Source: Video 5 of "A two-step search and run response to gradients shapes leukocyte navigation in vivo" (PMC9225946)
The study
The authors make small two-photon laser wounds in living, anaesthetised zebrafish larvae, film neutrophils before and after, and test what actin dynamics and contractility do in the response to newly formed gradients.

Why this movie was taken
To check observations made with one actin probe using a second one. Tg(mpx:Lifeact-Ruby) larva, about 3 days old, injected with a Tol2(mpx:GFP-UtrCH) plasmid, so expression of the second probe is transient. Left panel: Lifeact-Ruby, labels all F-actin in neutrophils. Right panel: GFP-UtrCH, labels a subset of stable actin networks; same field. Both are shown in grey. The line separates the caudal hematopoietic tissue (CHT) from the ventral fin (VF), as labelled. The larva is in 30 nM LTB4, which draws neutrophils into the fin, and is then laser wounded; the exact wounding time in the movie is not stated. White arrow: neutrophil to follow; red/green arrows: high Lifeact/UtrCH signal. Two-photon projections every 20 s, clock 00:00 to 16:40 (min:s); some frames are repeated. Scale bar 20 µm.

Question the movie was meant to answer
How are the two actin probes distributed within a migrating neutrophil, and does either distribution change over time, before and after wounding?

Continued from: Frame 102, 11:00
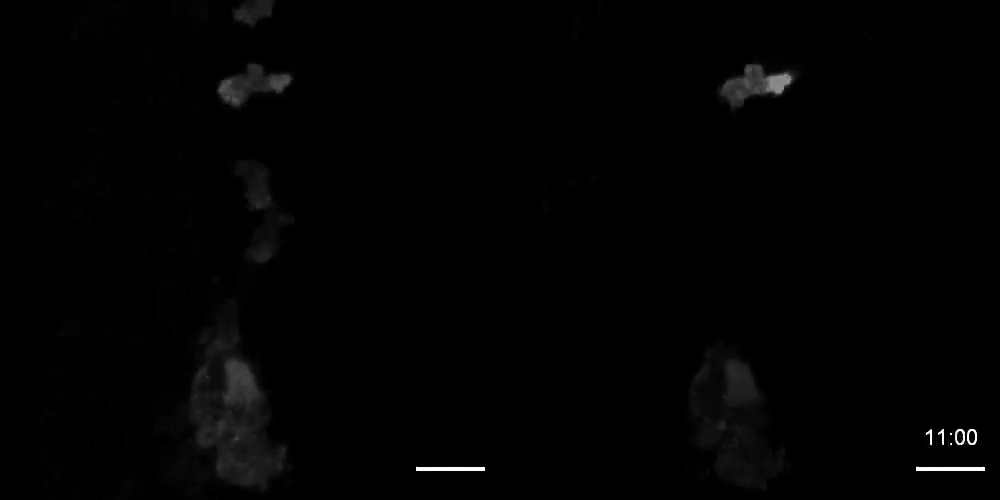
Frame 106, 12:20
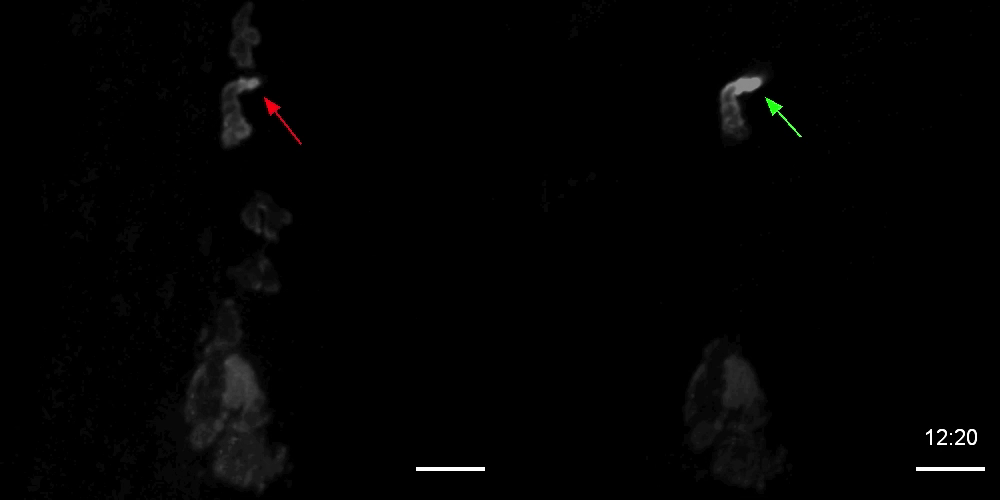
The followed neutrophil commits to the wound about five to six minutes after injury, which turns the earlier bend into sustained reorientation, and its rear regains Lifeact as it does so. Its front advances roughly 11 µm woundward in 80 s, while the lobe facing away is almost gone by 11:20 and the neighbouring rear absorbs it. The UtrCH-dense rear keeps its identity through the turn, moving about 9 µm toward the elbow as the new front narrows and extends at a right angle. Lifeact in the rear is still low at 11:20, then rises by about 40% by 12:20 and becomes the brightest part of the cell, where the arrow marks it. The rise begins more than a minute after UtrCH re-concentrated there and accompanies faster rear retraction. This fits dynamic actin steering while renewed F-actin joins a stable, probably contractile rear, though myosin remains unlabelled.

The former pair separates clearly, confirming two cells; each moves about 9 µm woundward. The Lifeact-only newcomer advances roughly 12 µm behind the followed cell. This shared direction strengthens the case for attraction to the wound, although the CHT boundary may also guide their paths. The damaged tissue changes little.

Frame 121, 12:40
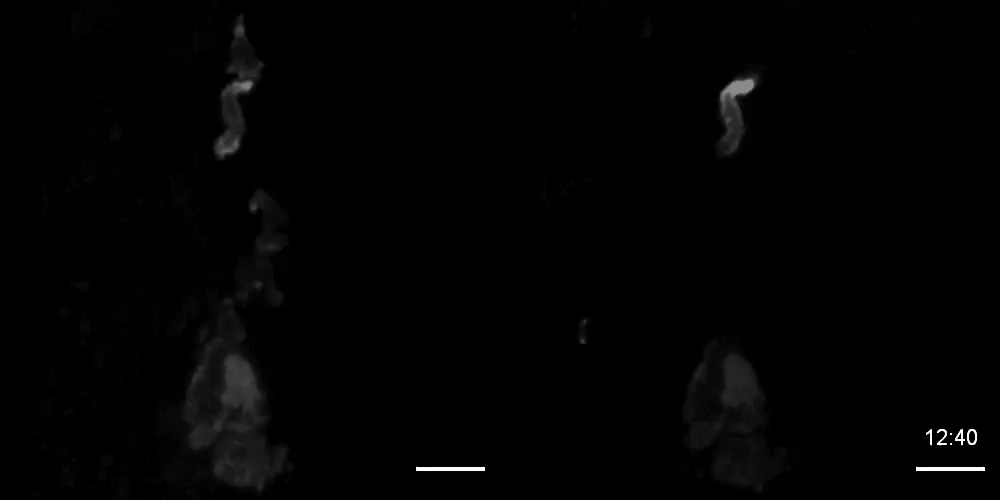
The followed neutrophil keeps migrating toward the wound, with its front and rear now advancing together. In 20 s the Lifeact-rich front gains about 3 µm, curving slightly toward the CHT, while the rear draws about 2 µm toward the elbow. The body narrows into an S shape, probably as the front steers around local obstacles or adjusts its heading while the rear still follows the earlier turn. UtrCH stays densest in the rear block and outlines the dim body as a thin cortex, so the rebuilt stable-actin polarity persists during directed movement. Lifeact is concentrated at both ends and lower between them.

The Lifeact-only newcomer advances about 3–4 µm with a broad front and tapered tail, reaching the followed cell's rear. The two separated neighbours also extend woundward about 3–4 µm, and the upper nearly regains contact with the lower. This streaming fits a shared wound cue, though the boundary may still channel them. A brief UtrCH-panel spot on the CHT side has no clear Lifeact counterpart and cannot be identified as a neutrophil.

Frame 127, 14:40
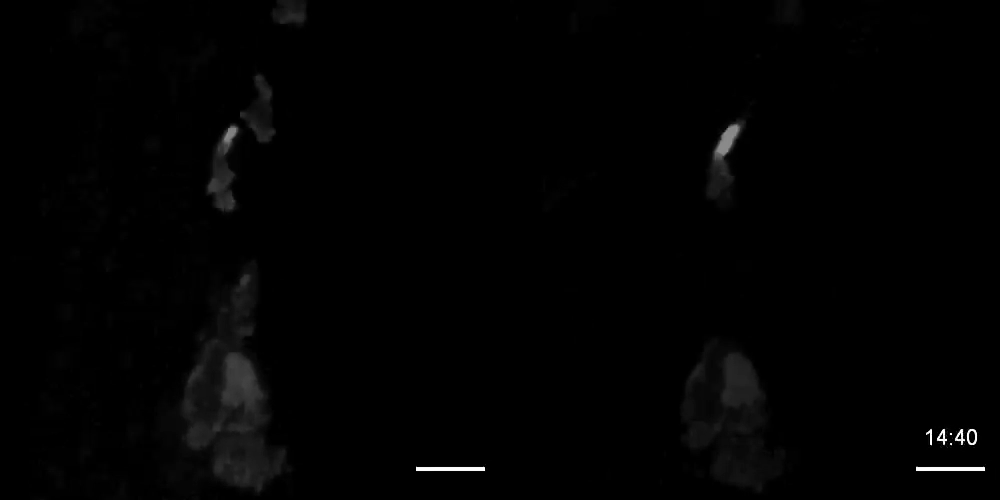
The followed neutrophil carries a strengthening actin-rich rear through a full cycle of wound-directed movement. Its front gains about 15 µm in two minutes, moving quickly at first, slowing while the body narrows behind a bulbous tip at 13:40, then speeding up again after 14:00. The rear first swings into line, straightening the elbow, and draws in about 10 µm only in the last minute. As it does so, Lifeact in the rear climbs back to its level before wounding while the front dims, so total F-actin is now clearly rear-biased even though the front keeps advancing. UtrCH spreads forward along the body cortex from 13:20 to 14:00, then by 14:40 is confined to a dense rear block against a dim front. Stable actin is probably swept rearward or lost at the front as the rear contracts, while a sparser, dynamic network advances the tip.

The Lifeact-only newcomer slips past this cell's rear on the fin side, so it is not simply following the same track. The two cells ahead merge into one outline abutting the wound, consistent with early clustering. Another cell enters behind, with faint UtrCH, possibly the uppermost one returning.

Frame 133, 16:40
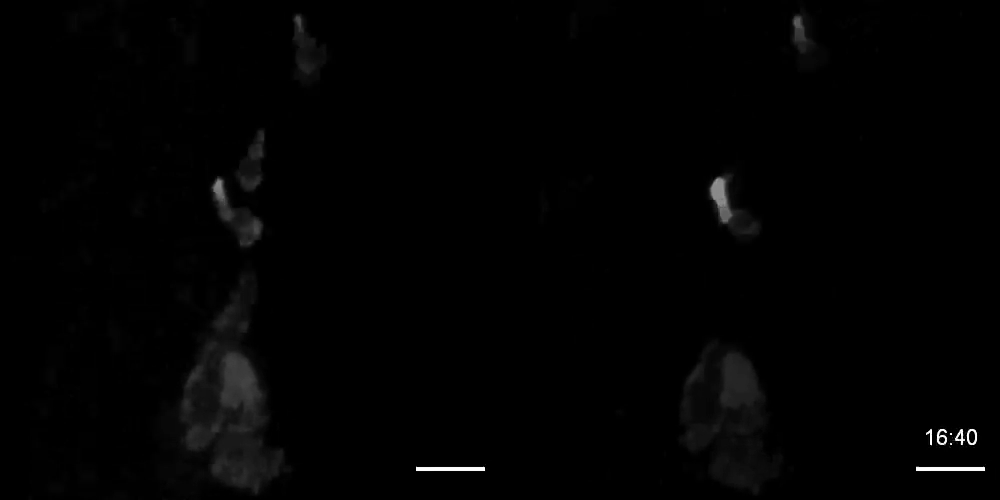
The followed neutrophil repeats its cycle of front extension, steering and rear retraction on the way to the wound. Its front gains about 5 µm by 15:20. From 15:40 it sends a lobe toward the fin side that is Lifeact-positive but UtrCH-poor, so new, dynamic actin probably makes the turn. The rear speeds up from about 1 to nearly 4 µm per 20 s and stays the brightest Lifeact region, two to three times brighter than the front. UtrCH first grades forward through the body, then by 16:40 condenses into a dense rod that stops abruptly at the dim new front, as expected if stable cortex is contracted behind the protrusion. Some of that brightening could be compaction.

The incoming double-labelled cell resolves two front lobes into one and advances woundward, its UtrCH concentrating in the trailing end. The pattern therefore recurs in a second cell. The Lifeact-only newcomer pauses, forks, then drops the fin-side lobe and moves on, still alongside the followed cell's rear. The cells abutting the wound barely move, consistent with arrest there. Overall, stable actin marks the rear before and after wounding, with partial spreading during reorientation, whereas Lifeact left the rear after wounding and returned once the cell ran toward the wound.

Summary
Neutrophils drawn into the fin by LTB4 migrate by extending an actin-rich front and retracting a rear where stable actin is dense. That rear is probably contractile, though myosin is unlabelled. From 00:00 to 05:20 the followed cell moves into the fin, then turns as front lobes compete and one wins, while its tail stays rich in UtrCH and Lifeact. Neighbours take divergent paths. The wound appears between 06:20 and 06:40. The followed cell stalls, and from 08:00 Lifeact fades from its rear and rises at its front, while UtrCH partly spreads into the body. By 10:40 UtrCH is again a dense rear block, but Lifeact returns there only from 11:40, as the cell commits to the wound. It then moves woundward until 16:40, alternately extending its front and drawing in its rear. A nearer Lifeact-only cell reaches the wound margin by 08:20, and others also head woundward. This timing and convergence favour wound attraction, although the CHT boundary may channel their routes and some cells faced that way beforehand.

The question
Largely answered for one cell. Before wounding, Lifeact marks both ends and peaks in the rear tip, whereas UtrCH is concentrated in the rear and weak in advancing lobes. After wounding both distributions change, but differently. Rear Lifeact falls by about a third between 07:40 and 08:40 and stays low until 11:20, with the front brightest at 09:00. It recovers partly by 12:20 and to its earlier level by about 14:00–14:40, when the front is comparatively dim. Total Lifeact is steady during the loss, so this is redistribution rather than bleaching. UtrCH stays rear-biased throughout: its densest area shrinks to about a third by 09:40, as some spreads forward, and recovers at 10:20. A separate Lifeact-only recording of a fin neutrophil from the same study shows a similar order: brightest in the front one minute after wounding, then in the rear by about four. That supports a wound-linked front-then-rear shift of total F-actin. Causation is unproven: there is one well-followed double-labelled cell here, no unwounded double-labelled control, display saturation in the rear and no cell-volume marker. UtrCH also spreads forward during later migration.

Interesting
1. The two probes come apart. UtrCH re-concentrates in the rear at 10:20, over a minute before Lifeact returns at 11:40. The rear may first be rebuilt from stable filaments and then thickened as it contracts. Fairly sure of the order, not of the mechanism, since probe saturation and affinity could shape it; test with unsaturated imaging in many cells, a myosin II reporter and Blebbistatin.

2. Losing protrusions join the rear. A side lobe merges into the UtrCH-dense bar (06:40–07:00), and the stalk does so later (10:00–10:20). Failed fronts may be converted to contractile cortex. Moderately sure of the merging, not of conversion; test with a myosin II reporter, a volume marker and local Rac photoactivation.

3. The damaged rim narrows quickly, from about 27 to 23 µm in 20 s and to about 17 µm by 07:40, before its fin side fills. Elastic recoil or epithelial contraction could narrow it, perhaps altering release of attractants. Sure of the narrowing, unsure of cause; test with epithelial membrane and myosin labels, contractility inhibitors and an attractant reporter.

